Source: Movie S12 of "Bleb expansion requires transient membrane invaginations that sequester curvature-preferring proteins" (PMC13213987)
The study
The authors film cultured cells that form blebs, which are rounded outward bulges of the plasma membrane that arise where it detaches from the underlying actin cortex. They ask how the membrane and proteins sensitive to its curvature are arranged as blebs form.

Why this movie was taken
It tests whether the localization of Piezo1, a curvature-sensing membrane channel, depends on its conformation. Living cells express YFP-tagged Piezo1 and are filmed before and after treatment with 50 µM Yoda1, a chemical activator that stabilizes the channel's open state. There is one panel and one channel, shown as an inverted projection, so darker means more YFP-Piezo1 signal. The printed clock runs from -140 to 110 s; 26 frames imply about 10 s per frame. Time 0 is presumably Yoda1 addition, but this is not stated. The cell line is not stated for this movie; other Piezo1 experiments in the paper use HT1080 and human melanoma M2 cells. Scale bar 5 µm.

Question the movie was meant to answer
Where is Piezo1 in the membrane of blebbing cells before and after Yoda1, and does its distribution differ?

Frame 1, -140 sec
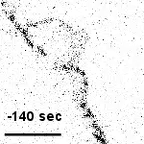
The plasma membrane of this cell is normally held against a contractile actin cortex. Where that attachment fails, cytoplasmic pressure pushes the membrane out as a bleb, which typically retracts once a new cortex assembles and contracts beneath it. Piezo1 is a trimeric mechanosensitive cation channel whose curved blades, when closed, bend the membrane into a dome bulging toward the cytoplasm. In other cells it is depleted from thin filopodia and enriched on nanoscale invaginations, with a preferred radius near 83 nm; Yoda1 makes it sort as if nearly flat [PMC9719557]. The experiment asks whether conformation sets where the channel resides.

Before treatment, the cell already carries a large bleb, roughly 5 µm across, and Piezo1 is unevenly distributed. The channel is dense and patchy along the cell edge, but on the bleb's far membrane its density per length is only about one-third as high. Piezo1 also lines much of the bleb base, interrupted by a gap of about 1 µm. This line probably marks plasma membrane invaginations at the base, where companion movies of this study show Piezo1 gathering; old cortex could also hold channels. The bleb's radius is about thirty times Piezo1's preferred one, so its gentle outward curvature alone should exclude few channels. Retention at the base and dilution in stretched or newly unfolded membrane are likelier reasons for the sparse bleb.

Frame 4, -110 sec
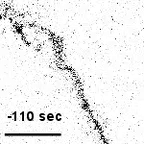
The bleb is retracting, and because this precedes the presumed Yoda1 addition, it is probably part of the cell's ordinary blebbing cycle. The bleb's far side barely moves at first, then draws inward by roughly 2 µm over about 20 s. In other blebbing cells, retraction follows reassembly of an actomyosin cortex under the bleb membrane. That is likely here too, though actin is not labelled.

Piezo1 becomes denser along the shrinking bleb, most clearly on its far side, where a sparse outline has become a thick, mottled band. The visible outline shortens by about a third while its density more than doubles, so crumpling into less projected area explains part of the gain but not all of it. Membrane tilting into the focal plane, or base membrane feeding back into the bleb, could supply the rest. Channel diffusion from the cell body is too slow to do so: at the rate measured in other cells, about 0.002 µm²/s [PMC9719557], Piezo1 would spread only about half a micrometre in 30 s. Piezo1 at the base persists on one side but is more broken toward the gap, as expected if invaginations there are opening. Low bleb signal therefore goes with the expanded state and is reversible without the drug.

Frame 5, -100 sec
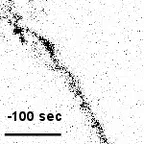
The bleb has almost finished retracting: its far side draws in by roughly another 1 µm in 10 s, leaving a shallow bulge nearly flush with the cell edge. That steady pace fits continued contraction of a reassembled cortex, although actin is not labelled.

Piezo1 along the far side condenses from a broad, mottled band into a narrower, denser one, while the flank nearest the base cluster stays thin and sparse. The rest of the cell edge does not darken comparably, so the enrichment is local. Over this interval the bleb's total Piezo1 signal hardly changes while its outline shortens by about a fifth, so crumpling the same membrane into less projected area is now enough to explain most of the rise.

At the base, the Piezo1 line shortens and the small cluster beyond it gives way to scattered signal. If these were membrane invaginations, they are probably opening out or being reabsorbed as the bleb comes in. All of this still precedes presumed drug addition.

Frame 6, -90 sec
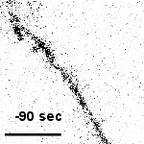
Bleb retraction is slowing as it nears completion. The far side draws in by only about 0.4 µm in 10 s, compared with roughly 1 µm over the previous interval, and the bleb is now a low swelling almost continuous with the cell edge. This slowing is expected as a contracting cortex, unlabelled here, runs out of protruding membrane to pull in.

Piezo1 remains dense on the former bleb, but the compact band has loosened into a patchier one. The flank toward the base cluster, thin and sparse before, now carries more signal. The channels may be spreading along the flattened membrane, or slack membrane may be redistributing with them. A short Piezo1 spur now projects inward from the band, where signal was only scattered before. It could be an infold of excess membrane or a remnant of the base, but one frame cannot settle which. The base line itself persists as a short stub, so reabsorption looks incomplete.

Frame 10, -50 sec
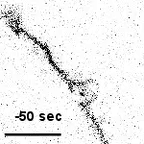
The cell has finished one bleb cycle and started another, still before the presumed drug addition. At the old site, Piezo1 now follows a continuous line along the cell edge. The inward spur faded within 10–20 s and the base stub merged with the edge, so both were probably transient folds or base remnants.

Several µm further along, the membrane was still unbroken at -80 s, but by -70 s a small bleb had pushed out. It now protrudes about 2 µm and has grown little since, as expected when pressure quickly inflates membrane that has lost its cortical attachment. Piezo1 is sparse on its far side from the outset, denser on one flank and in patches at the base.

Such early depletion fits dilution by unfolding or inflowing membrane, or channels held back at the cortex or neck. Curvature exclusion could contribute, but Piezo1 diffuses slowly in other cells, so clearing an already populated bleb would probably take longer.

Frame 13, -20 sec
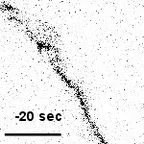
The cell has completed a second bleb cycle and begun a third, still before the presumed Yoda1 addition. The small bleb was drawn in mainly between -40 and -20 s and its site is now flush, so its cycle took roughly 50 s. Its Piezo1 outline had become more continuous at -40 s, when the bleb had already drawn in by a few tenths of a micrometre. Early crumpling can therefore account for some of that gain, with focus and noise as other contributors; channels diffuse too slowly to have refilled it in 10 s.

By -20 s, a new, broad bleb protrudes about 2 µm where the edge carried a dense Piezo1 line at -30 s, probably near the first bleb's site. Piezo1 is scattered sparsely over this bulge, which has no sharp outline and may partly tilt out of the plane, while a dense cluster remains at its base with a short outward spur. Unfolding or inflowing membrane probably dilutes the channels, while others stay behind in base invaginations or with the old cortex.

Next to it, a second stretch of edge has begun to lift, with Piezo1 split into two lines about 0.7 µm apart. Unlike the broad bleb, this low one carries nearly as much Piezo1 as its base.

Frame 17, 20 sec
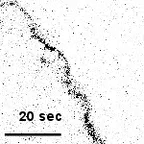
The cell retracts its third bleb while the low bleb beside it slowly grows, and this interval spans the presumed Yoda1 addition. The third bleb holds at nearly 2 µm until about -10 s, then draws in to nearly flush by 20 s, at a pace similar to pre-drug cycles, so the retraction machinery shows no obvious immediate change. Piezo1 stays sparse on that shrinking bleb and dense along its base, where a compact line remains. The spur seen at -20 s now looks more like part of this base line than a cleft.

The low bleb's membrane moves from about 0.7 µm above its base at -10 s to a little over 1 µm beyond the old edge by 10–20 s. Piezo1 traces it as a nearly continuous line, while the base breaks into scattered signal and one cluster well inside the edge. This line was already about as dense as the base at -10 s, before the presumed drug time, so Yoda1 need not explain it. A slow, shallow lift may simply carry its channels along, whereas a fast bleb dilutes them or leaves them behind. The inner cluster may be a membrane invagination remaining from the base.

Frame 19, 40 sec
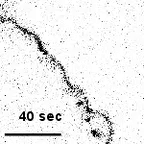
The cell is still blebbing after presumed Yoda1 addition, and Piezo1 now outlines a new bleb almost from the start. Further along the edge, a dense Piezo1 line was intact at 30 s; by 40 s the membrane there bulges by roughly 1.2–1.5 µm, a fast expansion typical of pressure inflating detached membrane. Piezo1 on its far side is about as dense as on the unblebbed edge, whereas earlier fast blebs had well under half the edge density. A bleb's curvature is gentle for so small a channel, so the change is perhaps best read as freer travel with the lifting membrane: open, flatter Piezo1 may no longer be held in nanoscale invaginations at the base. Still, this is one bleb, partly out of view, and its starting edge was especially rich in channels.

Piezo1 at the base has nevertheless split into separate clusters, which may be channels left in such invaginations or with the old cortex. Release therefore seems only partial.

The older low bleb is nearly flush. Its inner cluster compacted at 30 s, then gave way to scattered signal, consistent with a transient infold or base remnant, though it may have left focus. Toward the third bleb's site, the edge is now more continuous.

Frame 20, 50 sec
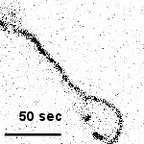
The new bleb is still expanding, and Piezo1 stays along its outer membrane as it grows. In 10 s the far side advances by about another 1 µm, and detachment seems to spread along the edge, lifting the flank outward by about as much. Pressure probably continues to drive this, before a new cortex can restrain the membrane.

Piezo1 now forms a nearly continuous line around the visible bleb, at over four-fifths of the edge density, whereas fast pre-drug blebs were sparse when expanded. The outline lengthens by more than half and its total Piezo1 rises in proportion. Crumpling cannot do that on a growing bleb and diffusion is too slow, so channels probably arrive with membrane drawn from the cell edge. Open, flatter channels that are not trapped at the base would make this easier; more of the bleb coming into view would also add signal.

At the base, one cluster fades but two persist, one now extending toward the bleb's far flank, so some channels remain in invaginations or at old cortex. The older bleb sites have smoothed into a continuous edge. Beyond them, near the margin of the view, scattered Piezo1 lies outside a dense edge, perhaps a sparsely labelled protrusion.

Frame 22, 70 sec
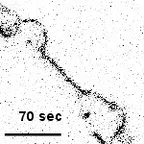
The cell starts another bleb under presumed Yoda1 exposure, and Piezo1 again outlines it while it is newly formed. The edge near the third bleb's site carried a dense, intact Piezo1 line at 60 s. Within 10 s the membrane there has bulged about 1.5 µm, a speed that suits pressure inflating detached membrane. Piezo1 on its outer membrane has about 70% of the edge density, so unfolding probably still dilutes it. Few channels remain at the base: one faint cluster and a denser, possibly folded neck. A second such post-drug bleb is consistent with freer travel of open channels, but its Piezo1-rich starting edge is a confound.

A third protrusion, beside this bleb and at the margin of the view, argues against a uniform change. At 60 s it was a sparse haze over a dense edge; by 70 s it has a resolved rim, but Piezo1 is still clearly denser in the inward-curved arc at its base. Channels can thus still be concentrated at a bleb base after the drug, much as before it.

The larger bleb has nearly stopped expanding. Its rounded outline turned angular by 60 s and Piezo1 thickened on one side, perhaps as a new, unlabelled cortex assembles. Two base clusters persist.

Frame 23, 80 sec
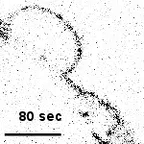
The cell inflates its newest bleb into its largest since presumed Yoda1 addition, and Piezo1 stays spread along the outer membrane. The far side advances roughly 3 µm in 10 s, while the neck shifts about 2.5 µm along the cell edge. Detachment from the cortex has therefore probably spread sideways, letting pressure lift membrane that carried a dense Piezo1 line at 70 s.

That line has left almost nothing at the base: apart from a faint cluster, Piezo1 there falls to about a tenth of the edge density, against roughly half at the base of the first pre-drug bleb. Most channels thus seem to have travelled with the membrane, as expected if open channels are no longer held in base invaginations. On the outer membrane the contrast is smaller. Piezo1 has dropped to about 55% of the edge density, compared with about 36% on the first bleb, and is thinner toward the opposite flank. That first bleb was probably older, and the edge here began Piezo1-rich.

The sharp neck is not clearly enriched. The sparse protrusion beside this bleb is no longer separate, leaving a dense patch near where its base was. The other bleb draws in slightly at its tip, perhaps beginning retraction, with its base clusters intact and scattered Piezo1 outside it.

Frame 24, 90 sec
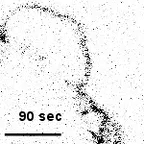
The cell is still enlarging its newest bleb, but more slowly and on one side, while its neighbour is now clearly retracting. The large bleb's flank advances by roughly 0.8 µm as its neck shifts nearly 2 µm toward the neighbour, yet its far crest barely moves. Cortical detachment has therefore probably kept spreading sideways, and lateral growth may be relieving pressure.

Piezo1 remains nearly continuous around the outer membrane but has thinned to a little under half the edge density, as expected if unfolding dilutes channels that travel with it. In a companion movie without Yoda1, another membrane protein, PD-L1, thins to a similar fraction on a large bleb while Piezo1 falls further, to about one-sixth. Dilution without extra exclusion would therefore suffice here. A short strand runs inward from the neck between the two blebs, probably an infold of membrane.

The neighbouring bleb draws in by roughly 0.8 µm, and Piezo1 condenses along it as before the drug, probably through crumpling. One base cluster stays in place while the membrane approaches it, suggesting anchorage in an invagination or at the old cortex. Outside this bleb, a diffuse patch of Piezo1 suggests another protrusion, out of focus or seen obliquely.

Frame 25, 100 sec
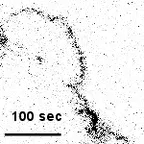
The cell has switched its large bleb from expansion to early retraction about 30 s after it formed, so both tracked post-drug blebs are now being drawn in. The large bleb's near flank retreats by roughly 0.7 µm, while its crest and shoulder move by only 0.3–0.4 µm. Its rounded outline has also become angular, as expected if an unlabelled actomyosin cortex reassembles and pulls unevenly. Piezo1 gathers into patches along this membrane, probably through local crumpling, although the opposite flank has thinned. The channels therefore stay on the bleb into retraction. At its base, the small cluster is more prominent than 10 s ago, so some Piezo1 persists there.

The neighbour retracts by about another 0.7 µm and Piezo1 condenses into a very dense band that has nearly met its base cluster, consistent with membrane folding back onto the old edge.

The strand running inward from the cleft between the blebs persists and now continues directly from the neighbour's membrane, as expected of an infold. Beyond the neighbour, the diffuse patch of Piezo1 is resolving into a line along its outer side, so a further protrusion is probably present there.

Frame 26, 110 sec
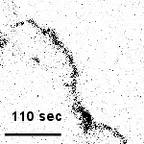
The cell is now retracting its large bleb in earnest. The shoulder draws in by about 1.8 µm in 10 s, several times its previous pace, the crest by about 1 µm and the near flank by almost as much. This spread of retreat suggests that an unlabelled actomyosin cortex now pulls under most of the visible membrane. Piezo1 thickens most where retreat is greatest, consistent with crumpling, so its density here does not by itself report a Yoda1 effect. The small base cluster stays nearly in place.

The cleft between the blebs has opened into a nearly smooth edge, leaving a short Piezo1 spur, as expected of a shrinking infold. The neighbour's dense band has merged with its base cluster, nearly completing its cycle.

Beyond the neighbour, the former diffuse patch is now a clear, outward-bowed line about as dense in Piezo1 as the earlier cell edge. It is probably another bleb or bulge coming into the plane, but its history is too indistinct to say whether it is expanding. Overall, the two well-resolved post-drug blebs carried Piezo1 while expanding. That supports conformation-dependent localization, but Piezo1-rich starting edges, a sparser protrusion at the margin and the use of one cell limit the inference.

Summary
Blebs form where membrane probably detaches from the cortex and pressure inflates it; they retract as a new cortex, unlabelled here, probably contracts. The first bleb, about 5 µm across, had about 36% of the edge's Piezo1 density on its far side at -140 s and was nearly flush by -90 s, with Piezo1 condensing along it. A smaller bleb appeared at -70 s, sparse from the outset, and was flush by -20 s. A third, seen at -20 s, retracted by 20 s, after presumed Yoda1 addition, still largely sparse. A low bleb beside it rose slowly across time 0 with a nearly edge-like Piezo1 outline already at -10 s. New blebs at 40 and 70 s carried Piezo1 along their outer membrane while expanding. The second grew by about 3 µm between 70 and 80 s and left little Piezo1 at its base. Both then retracted: the first merged with its base cluster by 110 s, while the second was still drawing in. A protrusion at the margin (50–70 s) was sparser with a dense base, and another outlined bulge was resolved by 110 s. Blebbing continued.

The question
Partly answered. Before Yoda1, Piezo1 was dense at the cell edge and parts of bleb bases, and roughly 35–45% of edge density on fast, expanded blebs (-140, -60 to -50, -20 s). Afterward, one bleb stayed at about 80–100% (40–70 s); the other fell from 70% to 55% and 45% as it inflated (70, 80, 90 s). At largest size, the two big blebs therefore differ only modestly on their outer membrane. Their bases differ more: the post-drug one kept about a tenth of edge density, the pre-drug one about half, although the other post-drug bleb kept strong base clusters. In a companion movie without Yoda1, a large bleb's membrane had about one-sixth of the edge's Piezo1 but over 40% of its PD-L1, so dilution alone does not explain exclusion there.

A bleb's curvature is gentle beside Piezo1's preferred radius of about 83 nm [PMC9719557]. Retention in small invaginations at the base, and release when the channel flattens, is therefore a likelier link to conformation than direct tolerance of the bleb's curvature. In filopodia, redistribution after Yoda1 took over 5 min, limited by diffusion [PMC9719557]; here, channels could travel faster with the membrane. Piezo1-rich starting edges are a confound, though the third pre-drug bleb also arose from one (-30 s) and became sparse. Retraction frames are poor tests because density rises without the drug too. One cell, few blebs, and no membrane marker, vehicle control or conformational readout in this movie leave causation unproven.

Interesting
First, some Piezo1 clusters stay behind as the membrane lifts, and one is met again by the returning membrane (40–110 s). Companion movies show persistent membrane puncta at bleb bases and Piezo1 gathering there with FBP17, so invaginations are the leading explanation, ahead of channels anchored to old cortex. I am confident the clusters persist, less so that these are the same structures. Co-imaging FBP17, actin and a membrane dye during Yoda1, with FRAP, would distinguish these.

Second, the low bleb at -20 to 20 s carried nearly edge-level Piezo1 without needing the drug. Slow, shallow lifting may carry channels along, whereas fast inflation dilutes them or leaves them behind. Confidence is low, from one bleb. Comparing the Piezo1-to-membrane-dye ratio with expansion speed in untreated cells would test it.

Third, blebs at -20, 40 and 70 s arose where Piezo1 had been dense 10 s earlier. Folded membrane there might supply bleb area, or local calcium entry might weaken or contract the cortex. Yet Yoda1 suppressed thrombin-induced blebbing in breast cancer cells [PMC9016622], so calcium's effect could go either way. Confidence is low because much of the edge is dense. Calcium and membrane-dye imaging, Piezo1 knockout and calcium-free medium could test this.

